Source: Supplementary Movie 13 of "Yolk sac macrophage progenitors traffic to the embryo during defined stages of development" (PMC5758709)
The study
The authors use genetic fate mapping and intravital microscopy in mouse embryos to study macrophage progenitors of the yolk sac, the first site of blood formation, and to ask whether, when and by what route they reach the embryo.

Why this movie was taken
It is part of the time-controlled labelling experiments. Csf1r-MerCreMer:Rosa26-eYFP embryos received one dose of 4-hydroxytamoxifen (injected into the pregnant mother) at embryonic day 8.5 (E8.5), so that cells expressing the receptor gene Csf1r around then, and their descendants, carry YFP (green). The yolk sac was filmed live at E10.5. Single panel, one colour; no separate vessel marker is described for this movie, and the tissue has background autofluorescence. The paper's intravital epifluorescence imaging was done in 37 °C PBS, at this age mostly on embryos separated from the mother. The printed clock runs from 0 to 59 s. Scale bar 100 µm.

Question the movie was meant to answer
How are the labelled cells arranged in the yolk sac at this stage, and do any of them move during the recording, and if so, how and where?

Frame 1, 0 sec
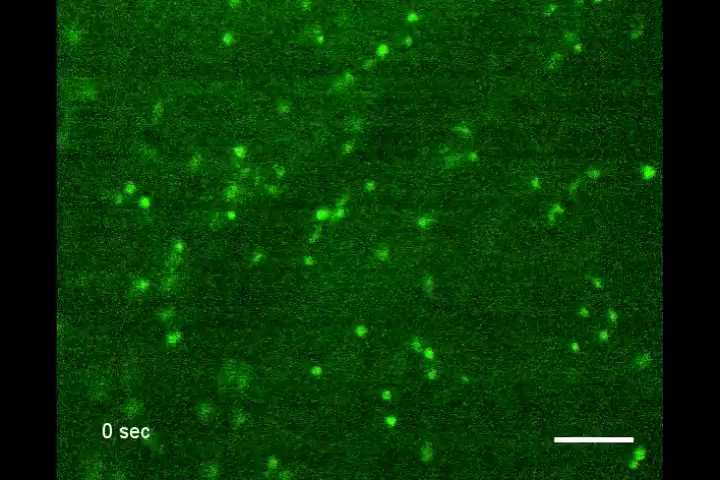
The E10.5 yolk sac is both a blood-forming organ and a vascular bed: its mesoderm carries a capillary plexus that joins larger vessels, through which the beating heart circulates blood between yolk sac and embryo. From other work, erythro-myeloid progenitors arise here from endothelium, and some mature through premacrophages into macrophages. The hydroxytamoxifen pulse at E8.5 let MerCreMer recombine the reporter in cells then expressing Csf1r, so YFP two days later marks ancestry, not current Csf1r expression, and may include progenitors, macrophages and other descendants.

The labelled population is now numerous and spread through the tissue, mostly as separate cells with some loose groups and short rows. Many are compact and rounded, roughly 10–20 µm across, while a few are elongated or bent, as in the close-up, which could mean spreading macrophages or simply touching neighbours. Fainter, blurred cells probably lie at other depths. The rows may follow vessels, but without a vessel marker I can't place any cell inside or outside a lumen.

The recording asks which cells hold their place and which move. Over a minute, crawling would shift a cell only slightly, whereas blood flow would carry it quickly along a vessel path. One frame cannot separate these.

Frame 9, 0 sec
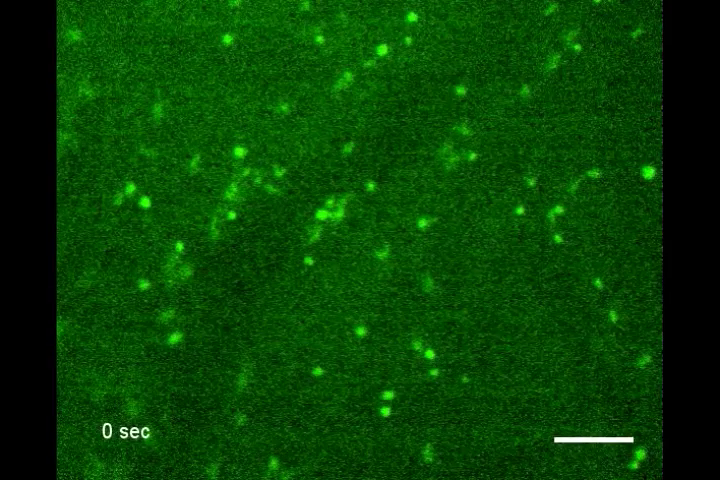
Blood flow is carrying some of the labelled cells while most stay put. The clock still reads 0 s, yet three rounded cells have left the loose group of five, and similar cells now lie toward a neighbouring row, after appearing at positions in between. If these are the same cells, they covered roughly 100 µm or more within about a second. Crawling macrophages manage only micrometres per minute, so these cells are almost certainly inside perfused vessels, though I can't match each one with certainty. Elsewhere, isolated round cells appear or vanish between moments, as expected of cells entering or leaving the field or focal depth.

One cell of a close pair moved only about 12–15 µm toward its stationary neighbour. That is still too fast for crawling, so slow flow in a narrow capillary or rolling along endothelium are possibilities.

The many cells that held position may be lodged in tissue or adhering to vessel walls. YFP alone cannot say whether the moving cells are progenitors or macrophages.

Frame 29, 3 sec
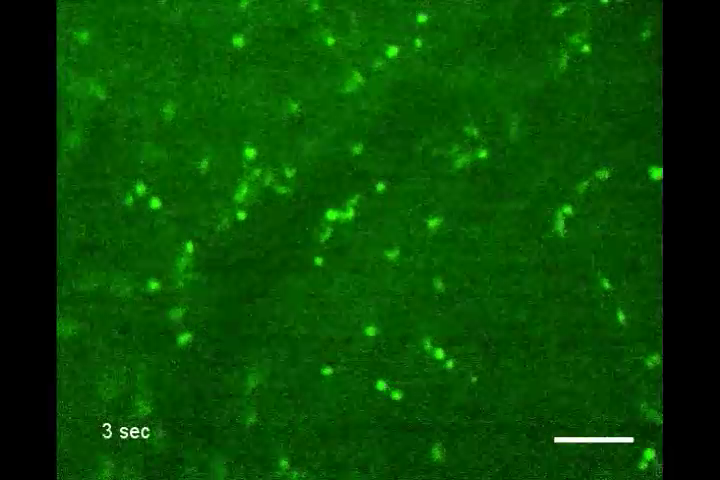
Blood flow keeps delivering labelled cells along what looks like the same vessel. The first travelling cells near the looped row have gone, and by about 2 s another loose trio of round cells appeared below it. They moved up toward the row, as the first set did, and were mostly gone by 3 s, covering roughly 100 µm in under half a second. Two groups taking a similar path in the same direction support a perfused channel, though I can't match every cell.

The close pair reveals a slower mode. One cell advanced around its neighbour in small, uneven steps and ended on the other side, about 38 µm along after allowing for a sideways shift of roughly 12 µm shared by the whole tissue. At around 16 µm per second it is too fast for crawling and far slower than the trio, so it is probably rolling on endothelium or creeping through a narrow, slowly perfused capillary. A second slow mover lies in the short row nearby, where one cell creeps about 14 µm along its middle neighbour, near 6 µm per second.

Most cells kept their relative positions, as expected if they are adherent or tissue-resident.

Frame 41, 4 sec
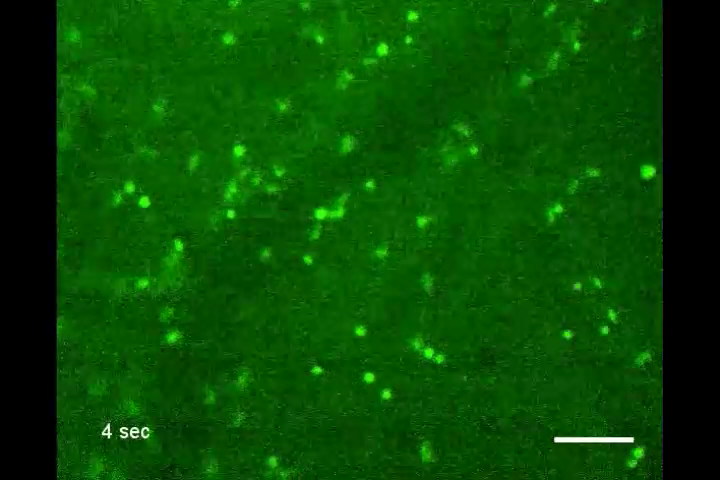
Blood flow brings a third set of labelled cells along the route below the looped row: three round cells appear and within about 0.4 s are found roughly 60–100 µm closer to the row. This is the third group to travel the same way, always toward the row and never back, which strengthens the case for a perfused vessel with a steady net direction and makes one set shuttling back and forth unlikely.

In the darker band of tissue beside the left-hand group, where few cells are lodged, single round cells appear at new positions from one moment to the next. They cannot be matched to each other, because cells in blood moving this fast would be replaced between looks. The band is probably a wider vessel, with blood absorbing the light, but no vessel marker confirms that.

The slow cell of the close pair moves another 8–9 µm away from its stationary neighbour, first almost pausing and then picking up again, as expected for interrupted rolling or hindered capillary passage.

Most other cells keep their relative positions after the whole tissue shifts sideways by about 13 µm, so they are probably adherent or tissue-resident.

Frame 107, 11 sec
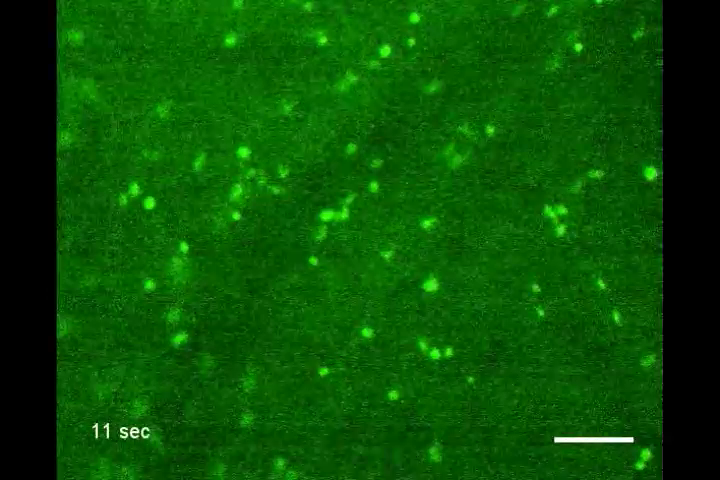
Slow transport, not crawling, carries the labelled cell that left the close pair. It moves away from its stationary partner, passes a second lodged cell, and reaches a faint cell that has held its place. Allowing for tissue drift, it covers roughly 130–140 µm in about 7 s, or near 20 µm per second, along a gently curving path. It advances at every sampled moment, by about 15–30 µm each time, so the earlier stop-and-go pattern has given way to steadier progress. Rolling on endothelium and passage through a slowly perfused capillary both remain plausible. The brighter spot at the end is probably the two cells overlapping, which need not mean adhesion.

Meanwhile, round cells keep appearing and disappearing along the route near the looped row, and one now lies beside the row's resident pair. Faster flow there probably continues, though I cannot match these cells individually. Most other labelled cells hold their relative positions, so moving and retained cells coexist.

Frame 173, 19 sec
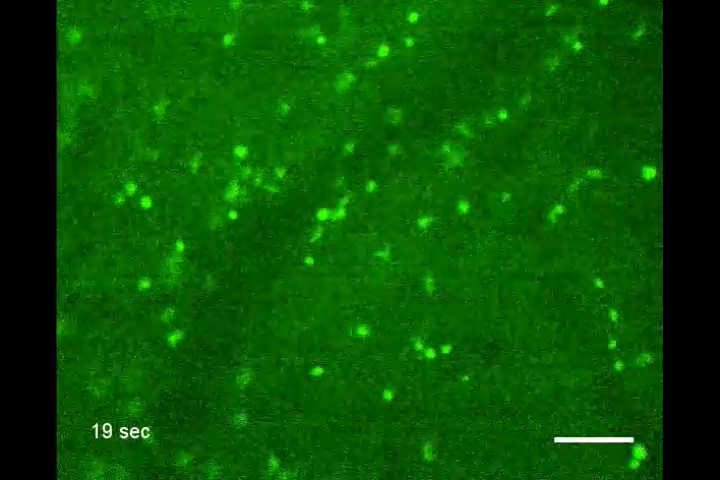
The slow cell is still being carried rather than crawling. It separates cleanly from the faint cell it overlapped, which stays in place, so the brighter spot was a passing overlap with no lasting adhesion. It then covers roughly 105 µm in 8 s, about 13 µm per second and a little slower than before, advancing at every sampled moment. Such persistence fits rolling or passage through a slowly perfused capillary, but cannot separate them.

A second slow cell now stands out beside the ring-like group. It creeps about 25 µm away from the group, near 3 µm per second, still much too fast for macrophage crawling; intermittent wall contact is a possible brake.

Meanwhile, singles, pairs and trios keep coming up the route below the looped row. They step toward the row by roughly 90–140 µm every 0.4 s, line up briefly beside its resident pair and leave past its end in the direction of the darker band, so flow here has one net direction and a speed of a few hundred micrometres per second. Most other labelled cells hold their places, so fast, slow and retained cells coexist within the same tissue.

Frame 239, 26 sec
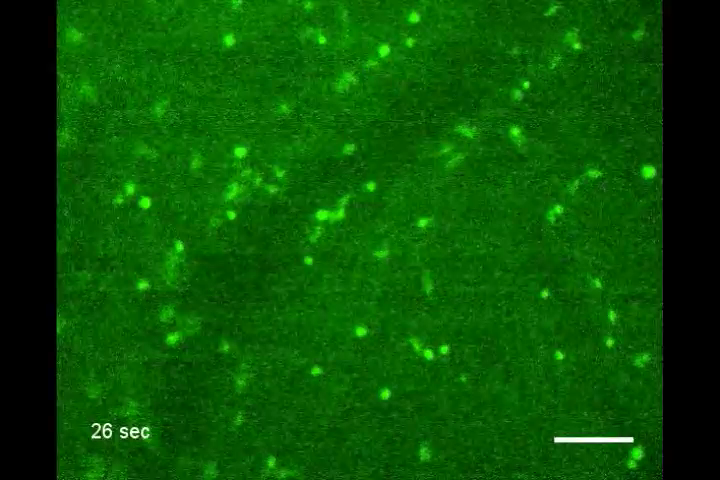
Slow transport now involves two labelled cells travelling in the same general direction at different speeds. The cell first seen in the close pair goes on past the loose group, covering about 115 µm in 7 s (roughly 16 µm per second) without stopping at any sampled moment. Ahead of it, a second rounded cell advances only about 45–50 µm, near 7 µm per second, so the distance between them roughly halves. If they share a channel, blood speed alone does not set their pace; cell size or wall contact probably slows the leader. Both are still far too fast for crawling, and rolling remains unproven.

Faster flow probably continues near the looped row, where singles and one close pair appear at isolated moments and are gone by the next. Single cells also come and go in the darker band, modestly supporting a wider vessel there. Most other labelled cells hold their places, with little net tissue drift, as expected of adherent or tissue-resident cells.

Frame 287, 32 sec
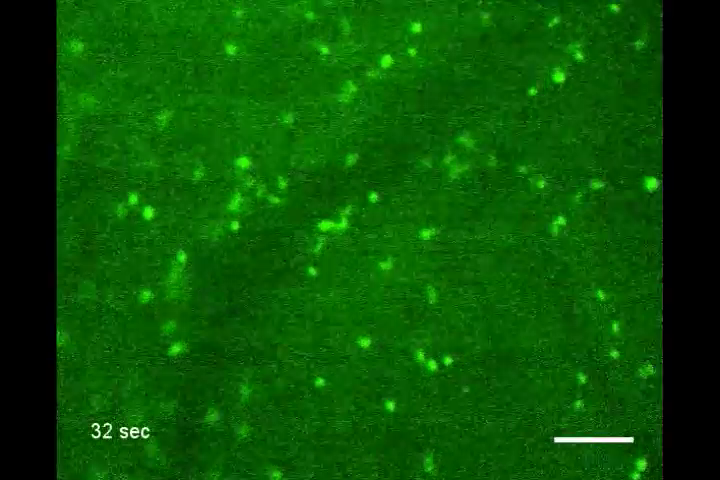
The second slow cell has nearly stopped, and the one that left the close pair overtakes it. The leader shifts only about 5–10 µm in 6 s after allowing for a tissue drift of roughly 13 µm, so it may have been caught on a vessel wall. The follower covers about 100 µm, speeding up from roughly 10 to over 20 µm per second as it passes some 25 µm to one side and goes on ahead. Within one vessel, that rules out strict single-file passage there and favours intermittent wall contact; separate or overlapping capillaries remain possible. The acceleration could reflect weaker wall contact or a change in local flow.

Faster traffic continues toward the looped row. Twice, at 30 and 32 s, two cells that were below or beside the row a moment earlier are found past its end, at the edge of the darker band, so this branch probably empties into the band. Two faint streaks lie along the branch at 30 s, probably cells smeared by a brief surge of flow. Most labelled cells drift together and keep their relative positions, so they remain retained.

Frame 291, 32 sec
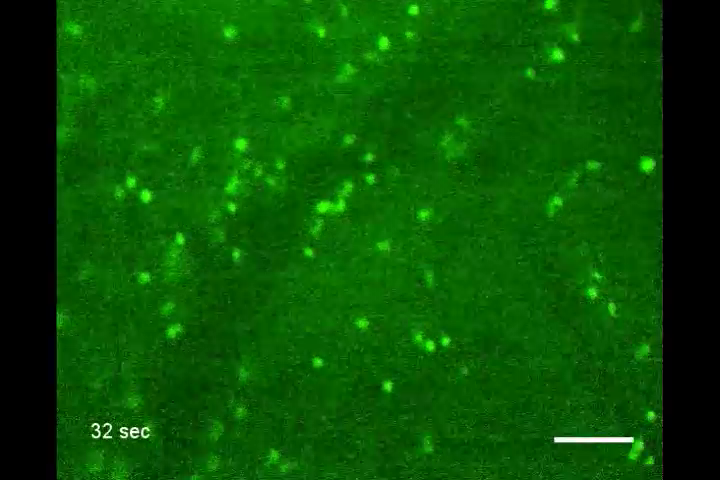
Fast blood flow continues to exchange labelled cells while the lodged ones ride along with their tissue. Within one sampled step, well under a second, the whole yolk sac shifts about 24 µm, roughly twice the earlier drifts. Most cells keep their spacing, so this is not migration; heartbeat, embryo movement or motion of the preparation could each cause it.

After allowing for that shift, several round cells away from the looped row are gone, including three loosely spaced ones. A single cell now sits beside the two that remained near them. Another new cell lies about 25–30 µm from a lodged cell just beyond the looped row, and one has appeared in the darker band, again fitting a vessel there. No intermediate positions are visible, so I can't match arrivals to departures, and a focal change could explain some fainter losses.

The step is too brief to refine the slow cells' speeds.

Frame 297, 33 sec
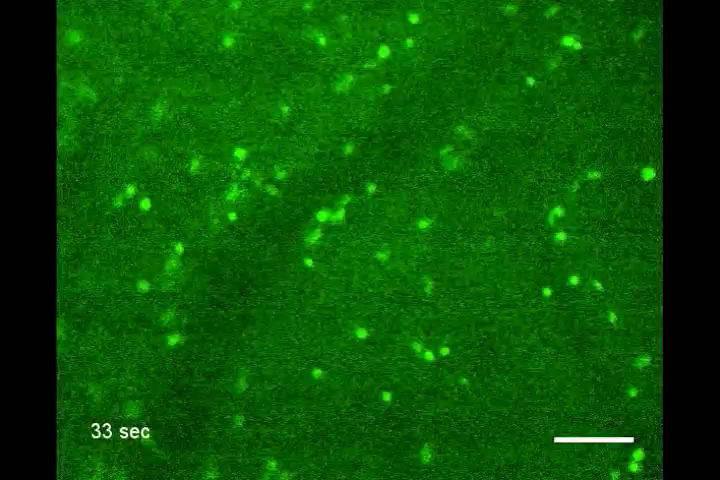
Blood flow sends what looks like another trio along the route below the looped row, toward the row like the earlier ones and further evidence for a perfused channel. One travelling cell there is replaced by three round cells, spread along a curve around the lodged pair. By 33 s those positions are empty and three similar cells lie nearer the row, one about 30 µm from its end. If they are the same trio, they moved roughly 50–120 µm in under a second and changed spacing on the way, as cells carried at different speeds across a lumen might. Individual matches remain uncertain.

Two cells along the darker band have also gone. An elongated signal appears briefly near the ring-like group, roughly parallel to the band, and is then absent; it is possibly a fast cell smeared during exposure.

The two slow cells now contrast sharply. The one that overtook moves on by about 30 µm and starts to overlap a lodged group ahead, while the one it passed keeps its place in the tissue, so one is still carried and the other held. Most labelled cells drift together by about 10–14 µm and keep their spacing, so they remain retained.

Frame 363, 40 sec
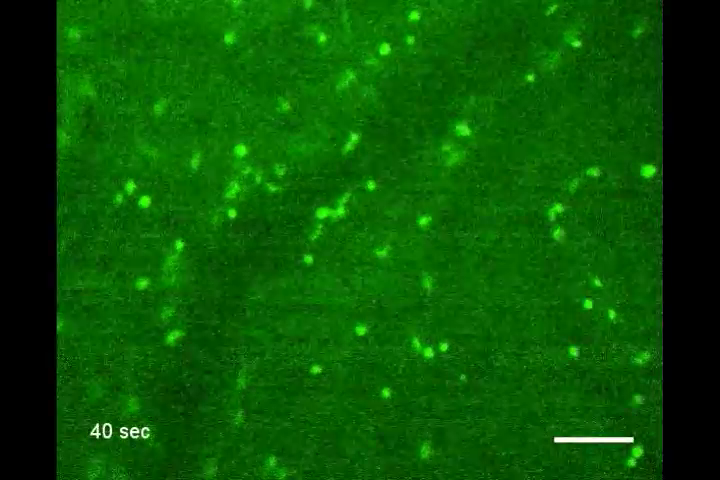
One slow cell travels out of view and the other stays caught. The cell that left the close pair passes the lodged group and runs on to the edge of the field, about 125 µm in 5 s or near 25 µm per second, leaving at about 38 s. The cell it overtook stays within about 2–3 µm of one spot in the tissue throughout, so it now looks firmly arrested, probably by adhesion or by a narrowing. Two cells on much the same course can thus have different fates.

In the darker band, single rounded cells appear at different points, including one midway across it at 38 s, and are gone at the next look, adding support for a wide perfused vessel.

Traffic near the looped row also continues. Cells pass the lodged pair and move toward the row by roughly 30–75 µm every 0.4 s. The uneven step length fits a pulsatile flow, and a spot occupied at two moments is held by successive cells. The tissue sways by about 13 µm and returns with its lodged cells' spacing intact, so their displacement is shared motion, not crawling.

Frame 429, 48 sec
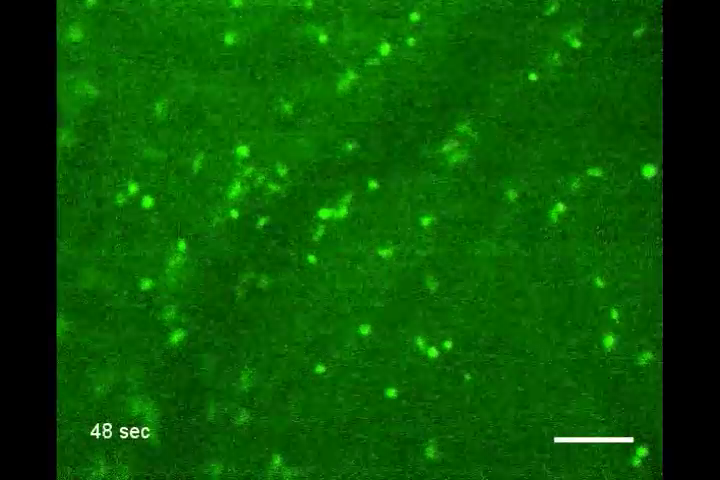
Blood flow keeps passing labelled cells through a tissue whose retained cells barely change. In the darker band, single cells and small groups appear and are each gone or displaced at the next look. A pair near the left-hand group at 44 s is probably found about 200 µm farther along the band 0.4 s later, close to the ring-like group. That is about 500 µm per second, faster than in the branch by the looped row, as expected of a wider vessel, and it heads the same way as the two slow cells did. Many retained cells flank the band, so they may line a large vessel's margins, though endothelium is unmarked.

The spot at the looped row's lower end is occupied again and again, but never for more than about a second and by cells coming up the branch, so it is a point of passage, not of lodging. The arrested slow cell still holds its place beside this traffic.

Retained cells in the lower tissue shift together by about 5–6 µm while upper ones hardly move, fitting flexing of the thin yolk sac, not crawling.

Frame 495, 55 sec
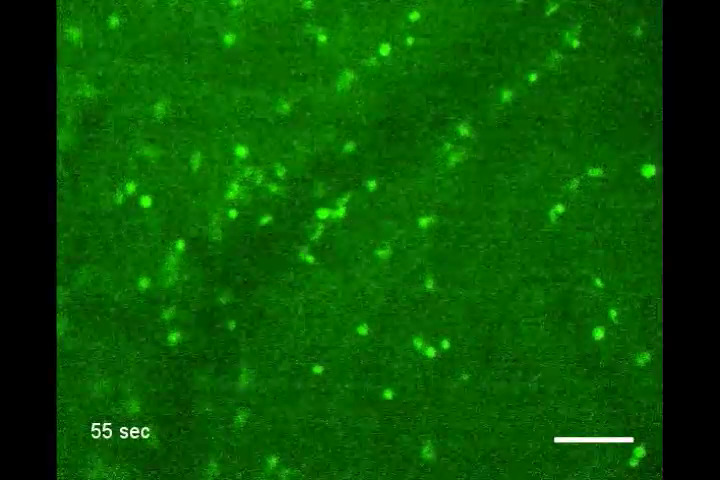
Blood flow carries labelled cells, one after another, along a single track past the lodged pair and toward the looped row. Each cell comes from below the pair, passes it and reaches the row, moving roughly 30–60 µm every 0.4 s. One passes from 49 to 51 s, the next from 51 to 53 s and another from 53 to 54 s. Because each new cell enters behind the last, widely spaced looks can make the train seem to run backward; followed step by step, it runs toward the row, as earlier groups did. At about 100–130 µm per second these cells lie between the slow cells and the fast trios. Now and then a cell hardly advances for one step, as under a weak, pulsatile flow.

In the darker band, cells still come and go. A spot beside the ring-like group is occupied at 48, 51 and 55 s but empty between, as expected when cells are swept past and caught at different points. The arrested slow cell keeps its place. Most other cells hold their spacing within a few micrometres, so retention persists beside ongoing traffic.

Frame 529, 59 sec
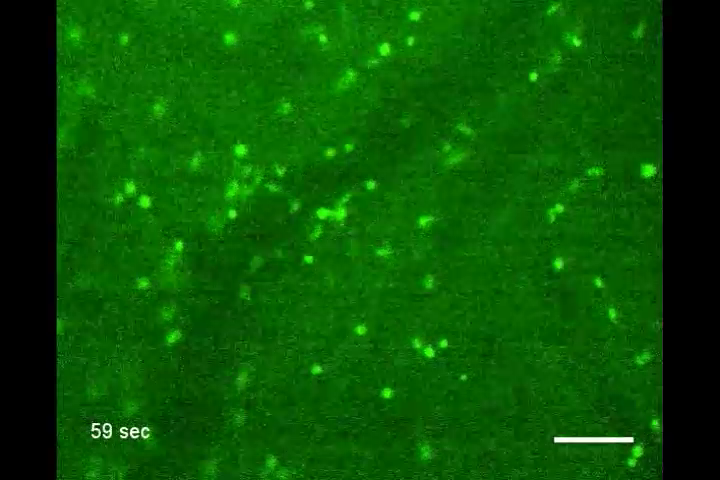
Blood flow still carries labelled cells past a largely retained population as the recording ends, and a slower mode reappears. A rounded cell to the far upper left moves about 25 µm in roughly 4 s, advancing at nearly every look while its neighbours hold still. At some 6 µm per second it is again too fast for crawling, so rolling or hindered capillary passage is likely.

Along the track past the lodged pair, single cells continue toward the looped row, unevenly: one almost pauses near 56 s, while others cover roughly 50–100 µm in 0.4 s. This fits pulsatile flow with one net direction. In the darker band, faint cells repeatedly appear and vanish. A cell on its far margin, beside the arrested slow cell at 55 s, has gone by 56 s and was only passing; the arrested one has held its place since about 26 s.

Over the minute, most cells stayed, and after correcting for tissue sway nearly all of them ended within about 2 µm of where they began, while others were probably carried in blood, slowly or fast. No crawling or vessel exit was visible, and YFP cannot identify cell type or destination.

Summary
By E10.5, the yolk sac still holds many cells descended from those expressing Csf1r around the E8.5 pulse, while blood flow carries others. Most YFP-marked cells lie singly, in loose groups or short rows, and keep their places from 0 to 59 s, most within about 2 µm once shared tissue sways (strongest around 32 s) are removed.

Throughout, rounded cells, singly or in trios, travel up a narrow branch toward the looped row, at roughly 100–250 µm per second with brief near-pauses, and then pass into a darker band about 100 µm wide. In the band, cells move at roughly 250–600 µm per second, from the left-hand group toward and past the ring-like group. A slower mode also appears. The cell leaving the close pair travels at roughly 10–25 µm per second until it leaves the field at about 38 s, overtaking another that crept from the ring-like group and has been arrested since about 26 s. Rolling or hindered capillary passage would explain such speeds, with flow supplying the force and wall contact the brake.

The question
The movie largely answers the question. It shows scattered, mostly separate labelled cells, of which most stay put and a minority move. Movement is fast in the branch and the darker band, and slow along one curved path (0–38 s), beside the ring-like group (0–26 s), in the short row (0–8 s) and at the upper left (54–59 s). Speeds, confined paths and a consistent direction strongly favour transport in blood. Two streams merge into one, which suggests a collecting, vein-like vessel; in other work vitelline veins return yolk sac blood to the embryo (PMC11137303), but this vessel's identity and destination are guesses. Vessel walls, rolling and cell identity remain unresolved. No cell was seen leaving a vessel or arriving in the embryo, and one minute is too short to exclude slow crawling by retained cells.

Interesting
A cell may be caught beside retained neighbours. In the short row below the field's centre, one cell lies about 25 µm from its middle neighbour at 0 s, creeps some 30 µm around it by 8 s and then barely moves to the end. Adhesion or a capillary branch could arrest it. Confidence is fairly high for the movement and moderate for the cause; a vessel dye and adhesion blockade would test this.

One slow cell stops while another passes. The cell from the ring-like group slows from about 7 µm per second to a halt near 26 s and stays for over 30 s, although a second slow cell goes by at 31 s some 25 µm to one side and fast cells stream past nearby. Local adhesion, a snag in the wall or a separate capillary could explain it. Confidence is high for the arrest and low for the cause; endothelial staining and longer filming would help.

Flow in the branch is uneven but keeps its direction. Steps vary from almost nothing to over 100 µm per 0.4 s, and streaked cells appear at 30 s, as a heartbeat would cause. Confidence is moderate, because sampling every 0.4 s is too coarse to resolve beats; faster filming with a heart recording would test it.

